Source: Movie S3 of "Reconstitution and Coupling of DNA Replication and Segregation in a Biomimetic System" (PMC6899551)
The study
The authors rebuild DNA replication and DNA segregation from purified parts, as modules for a minimal synthetic cell. For segregation they use the ParMRC system of plasmid R1: the actin-like ATPase ParM, the adapter protein ParR and the centromeric DNA site parC.

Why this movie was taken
It is part of the description of the segregation system in an open reaction between slide and coverslip, with no cells. Streptavidin beads of 300–350 nm carrying Cy3-labelled parC DNA (14 pM) are mixed with 5 µM ParM (30 % Alexa488-labelled), 250 nM unlabelled ParR and 10 mM ATP. Widefield fluorescence, single panel. Green should be Alexa488-ParM; no separate red bead (Cy3) signal is evident in the two frames seen, so bead positions are not independently marked. 31 frames, stated as 20 s apart; no clock is printed. Scale bar 5 µm.

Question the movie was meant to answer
How do the ParM structures and the beads behave over time?

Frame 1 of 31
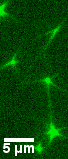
This is a plasmid-segregation machine rebuilt from purified parts. ParM, an actin-like protein, polymerises with ATP into filaments. From other work, filaments left unprotected hydrolyse their ATP and collapse, whereas ParR bound to parC DNA holds one filament end, shields it and lets subunits add there. Filaments from two parC sites can then pair antiparallel, and their growth pushes the DNA apart. Here each bead carries many parC copies in place of a plasmid, and 10 mM ATP supplies the fuel. The movie asks whether bead-anchored ParM keeps growing, searches for partners, and moves or separates beads.

Assembly is already under way. ParM is concentrated in several star-shaped foci with tapering rays, as expected of asters nucleated on ParR–parC beads, though no bead signal confirms this. The largest star spans about 3 µm, far more than one 300–350 nm bead, so its core is probably dense filaments and perhaps clumped beads. A faint ParM strand joins it to a smaller aster about 8.5 µm away, a candidate spindle, although one frame cannot show whether it bears force. Another ParM structure is an elongated, split bundle without a compact core. The diffuse signal between them probably includes unassembled ParM available for growth.

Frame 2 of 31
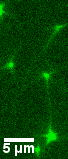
The two ParM asters joined by the strand have moved apart, as expected if filaments between them are lengthening by subunit addition at their ParR–parC-bound ends. Their spacing rises from about 8.6 to 10 µm, roughly 75 nm/s, and each aster shifts about 0.8 µm in opposite directions along the strand's axis. Shared drift cannot explain that. The strand still spans most of the gap, though more faintly, so it probably lengthened rather than broke. Other asters moved about 0.3–0.6 µm, so independent diffusion could contribute, and one interval does not prove pushing.

Unpaired rays look less persistent. The aster to the left of the pair has lost its long arm and looks rounder, and the large star's side rays are blunter. Unpaired filaments may be depolymerising, although rotation or tilt out of focus would look similar. The split bundle is now a curved tail with a brighter, bent head, so it changed shape and orientation without clearly gaining a partner.

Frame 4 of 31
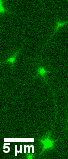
The paired ParM asters keep separating while the strand between them bows outward, so the spindle is still growing and is probably buckling. Their spacing rises from about 10 to 12 µm over 40 s, now three successive increases, but the rate falls from roughly 75 nm/s to 60 and then 35 nm/s. The strand is faint, yet it spans the whole gap in both new frames as an arc bulging to one side, by about 1 µm and then 1.8 µm. Measured along that arc, the strand lengthens from about 10 to 11.6 to 12.8 µm, a steadier 60-70 nm/s. ParM is therefore probably adding length faster than the asters can move apart, so the bundle bends under compression and less of its growth becomes separation. Sideways flow on a slack strand could also bend it, but would not by itself explain the added length.

The smaller aster beside the large star moves away with it, and a faint ray lies between them, so they may be linked or carried by local flow.

The left aster now shows a ray in both new frames, so its earlier rounding is weak evidence for lasting disassembly. The separate bundle's tail straightens, then dims.

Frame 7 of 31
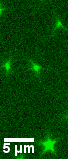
The candidate ParM spindle stops pushing its asters apart and can no longer be traced. The pair separates from about 12 to 13 µm over 60 s, but the rate falls from roughly 30 nm/s to 15 and then about 5, near measurement error. After bowing outward, the strand may have bent out of focus, lost its filament overlap or broken; the frames do not tell these apart. The large star nearly stops, while its partner slides sideways, so its late motion is no longer mainly pushing along the old axis.

Another ParM aster appears beyond the side toward which the strand bowed, with a weak haze reaching toward the large star, and it is already leaving view by the last frame. Its haze would hide any remaining arc, and no clear bridge to the star forms.

The partner keeps a ray through the last three frames and comes closer to the left aster (about 5.4 to 4.8 µm), but no bridge joins them. Drift could explain part of this.

The small aster beside the large star moves roughly 1.5 µm away from it, which weakens the idea that the two move together. ParM pushing is possible, but unproven.

The separate bundle now has a compact core with splayed rays, so it may be a bead-anchored aster previously seen at an angle.

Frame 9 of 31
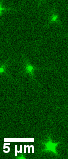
The ParM asters persist, but they now wander more than they separate, so directed segregation of the original pair appears largely over. The pair's spacing rises only from about 13.2 to 13.5 µm, with no visible strand. The smaller partner moves about 1 µm sideways to the old axis, mostly in the last 20 s, while the large star shifts about 0.3 µm the other way. A growing spindle should push along its length, so diffusion or local flow is the more likely cause.

The partner and left aster go from about 4.8 to 5.2 and back to roughly 4.8 µm apart, without a bridge. Their earlier approach therefore gains no support as ParM capture.

Rays remain changeable: the aster that came from the bundle moves about 1.2 µm and loses its long splayed rays, whereas the large star keeps its arms. Unpaired filaments may have shortened, but tilt or defocus could mimic this. The retained cores suggest that ParM stays assembled, probably at ParR–parC beads.

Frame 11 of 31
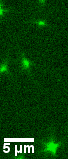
The ParM asters stay assembled and keep changing neighbours, but nothing here identifies a working spindle. The original pair separates again, from about 13.5 to 14.5 µm and mostly in the last 20 s. That makes the earlier view that its segregation was largely over less certain. However, the smaller partner does nearly all the moving while the large star hardly shifts, and no strand joins them. The large star is probably heavier, or held by the glass, so unequal movement alone does not exclude pushing.

The partner and left aster close from roughly 4.7 to 3.8 µm, reviving the possibility of ParM capture. Their faint rays do not visibly meet, so diffusion remains sufficient.

The bundle-derived aster travels about 2.3 µm, faster in the second interval, and ends as a short, flattened focus with a faint side ray. It has probably rotated while diffusing, although its filaments could also be remodelling. Movements differ in direction between asters, so uniform flow cannot explain them all.

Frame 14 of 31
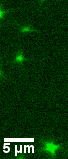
The ParM asters still diffuse and reorient, with no bridge forming. The original pair separates from about 14.5 to 15.5 µm in the first 20 s, then adds only about 0.3 µm in the next 40 s. That first step points almost directly away from the large star, as pushing would, but no strand is visible and the star hardly moves. The partner's next sizeable move is mainly sideways, so a brief diffusive run is at least as likely.

The partner and left aster come no closer than about 3.7 µm before the left one drifts almost out of view, which weakens the capture idea. The bundle-derived aster approaches the partner instead (about 7 to 5 µm) without contact. It turns compact, then stretches out with a faint tail. Rotation of a lasting filament bundle explains this reversal most simply, although ParM growth of a micrometre or so in 20 s is plausible. The asters look dimmer at the end, but so does the background, so this alone does not show disassembly.

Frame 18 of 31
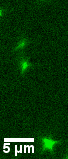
The bundle-derived ParM aster comes up to the partner, and by the last frame filaments fill the gap between them, a probable capture. It stays about 5 µm from the partner for 40 s, then closes to about 3.5 µm, moving roughly 1.4 µm per frame. The partner turns a ray toward it, which covers most of the gap one frame before the two join. The bundle-derived aster's own long axis points elsewhere and stays about 2 µm long, which supports rotation of a lasting bundle; shorter filaments from its flank probably make the contact. This fits search and capture, although rays that merely overlap would look similar at such short range.

The original pair now moves back together, so no stiff spindle is holding it apart. Its spacing falls from about 15.8 to 13.6 µm, mostly in the last 40 s. The partner does most of the travelling, and the large star also shifts about 0.7 µm toward it. Growth between these two cannot produce this, but a push from the arriving aster behind the partner could have begun, and diffusion or local flow could also contribute.

A bare bead of this size in water would diffuse about 10 µm in 20 s, so filament drag, crowding or glass contact probably slows these asters.

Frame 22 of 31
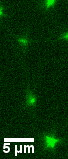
A second ParM spindle pushes the partner away from the bundle-derived aster. Their spacing grows from about 3.5 to 10 µm in four nearly equal steps, 70-90 nm/s and similar to the first pair's initial rate. A faint, nearly straight strand bridges the gap: it is clear at 5 µm, then thins as it lengthens but can still be followed from one aster to the other, close to the detection limit. The strand lies along the line of separation, as expected if ParM adds subunits at ParR–parC-bound filament ends. The partner now moves 1.1-1.9 µm per frame, always away from that aster, whereas its earlier wandering steps were at most about 1 µm and changed direction. Such steady, directed travel is hard to explain by diffusion. The partner does most of the moving.

The push carries the partner toward the large star (about 13.6 to 7.5 µm). The large star and bundle-derived aster do not share its motion, which argues against uniform flow, though local flow remains possible.

Two other asters enter view. The one at the right edge extends a ray toward the bundle-derived aster, and a very faint trace lies between them at the end, with almost no signal in the middle of the roughly 7 µm gap, so a ParM link there is only a possibility.

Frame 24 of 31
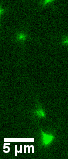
ParM growth from the bundle-derived aster remains the best explanation for the partner's long run. Their separation rises from about 10 to 11.6 to 13.2 µm, still close to 80 nm/s, so the steady pace now spans six intervals. The bundle-derived aster also retreats, by about 0.4 µm per frame, as expected if filaments load both ends. The strand between them is now failing or too thin to detect: it survives only as traces near the two asters and sinks into background in mid-gap. Motion that persists after the strand fades suggests that a few filaments still push, but the partner's last step veers roughly 30° off their shared axis, so local flow is not excluded.

The partner now resolves into two parallel streaks with a brighter leading end and a faint ray trailing toward the aster behind it, probably filaments trailing behind its bead. It comes within about 4.4 µm of the large star, which shifts about 0.6 µm toward it and shows a thin ray on the facing side. The ray could be ParM growth or rotation of the star; it does not reach the partner, so capture has not been shown.

The faint trace to the right-edge aster disappears while their spacing stays near 7.5 µm, so a ParM link there gains no support.

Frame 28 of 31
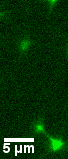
The original ParM pair meets again and forms a visible bridge, the clearest candidate spindle so far. The asters close from about 4.4 to 1.5 µm over 40 s, with rays growing or turning toward each other, until their filaments merge. This fits search and capture, probably by antiparallel bundling, although filaments merely crossing would look similar at first.

Separation then supports a real link. Spacing rises to about 2.5 and then 3.9 µm (roughly 50, then 70 nm/s) along the bridge's own axis, as expected if ParM adds subunits at ParR–parC. The bridge stays straight and thins, perhaps because the filament overlap shrinks, but at 3.9 µm it is still continuous from one aster to the other.

The large star now does most of the moving, so it is not simply fixed to the glass. The partner's long run away from the bundle-derived aster ends at the encounter and that gap shrinks from about 16 to 14 µm, so no stiff ParM strut holds them apart now; no strand between them can be traced.

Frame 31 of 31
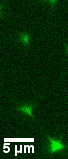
The ParM bridge pushes its two asters apart again, the movie's strongest case for a working spindle. Spacing rises from about 4 to 5.6 and then 7.3 µm, a steady 80-90 nm/s close to the first pair's early rate, with the strand straight, unbroken and nearly along the line of separation. Subunit addition at ParR–parC-bound ends is the likely driver. The partner now does nearly all the moving. It heads back toward the bundle-derived aster that had pushed it away, and that gap shrinks from about 14 to 12 µm, so the partner swings between two neighbours like a pendulum.

Separation then drops to roughly 10 nm/s while the strand fades abruptly to a straight trace at the limit of detection, leaving a short ray on the partner pointing toward the star. Most of its filaments have probably lost their antiparallel overlap, disassembled or left focus; general dimming adds to the fading, so full breakage is not shown. ATP exhaustion is unlikely with 10 mM supplied.

Overall, ParM asters persist, wander, meet and separate, which supports repeated search, probable capture and pushing by successive spindles. Without a bead signal, DNA segregation itself remains inferred.

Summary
ParM uses ATP to build filaments, and ParR on parC DNA is known to hold one filament end and promote growth there. Antiparallel pairing of filaments from two parC sites can then make a spindle that pushes the sites apart (PMC3794156).

Here ParM asters, probably centred on beads, persisted for all 10 min, and one of them, the partner, swung between neighbours like a pendulum. At 0–60 s a strand joined it to the large star while they separated from 8.6 to 12 µm, at about 75–80 nm/s and then slower, as the strand bowed outward by almost 2 µm. From about 2 to 5 min the asters mostly wandered and reoriented.

Near 340 s the bundle-derived aster met the partner. A faint strand then joined them while the partner ran toward the large star at about 80 nm/s, and the run continued to 500 s after the strand had faded from view. At the star their ParM filaments merged into a bridge. The two separated again, reaching 80–90 nm/s at 540–580 s, then nearly stopped at about 7.5 µm as the bridge faded to a bare trace.

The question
The movie largely answers this for ParM: lasting asters with changeable rays meet, join, push apart and lose their link, after which the aster can pair with another. The supplement calls this kind of recording "pendeling", and the partner fits that: away from the star (frames 1–14), back to it (18–26) and away again (26–30). Strands accompany the start of the first swing (1–4), most of the second (18–23) and the whole of the third (26–30), which is the best evidence for a working spindle. Separation is therefore not permanent in this open reaction.

Bead behaviour is only inferred, because no Cy3 signal marks the beads. ParM growth was not measured directly either: no subunits were tracked, and there is no control without ATP or ParR. Pushing is therefore probable, and DNA segregation unproven.

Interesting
1. *One aster took part in three successive spindles with two neighbours (frames 1–4, 18–23, 26–30).* ParM–ParR–parC ends may stay competent after a spindle fails, and pushing away from one bead may deliver an aster to the next. Fairly sure of the sequence, less sure of the second strand, which is faint. Two-colour beads imaged every 1–2 s would test it.

2. *All three separations ran at about 70–90 nm/s while pushing freely, and the first strand kept lengthening at 60–70 nm/s along its arc while spacing slowed (frames 2–4).* Subunit addition, more than drag or spindle length, may set the speed, with bowing absorbing growth that cannot move the asters. Fairly sure of the numbers, less of the cause; distances are projections. Varying ParM concentration should change the speed, whereas raising viscosity should change it little but increase bowing. Bleached marks on the strand would show where subunits enter.

3. *Strands thin as they lengthen: the last one carries less than half its signal per length at 7.3 µm compared with 3.9 µm (frames 28–30).* Shrinking antiparallel overlap or loss of filaments from the bundle may limit how far a spindle pushes. Unsure, because tilt, defocus and bleaching also dim a strand. TIRF or confocal stacks that count filaments along the strand would test it, and cutting the strand with a laser should stop a pushed aster at once.

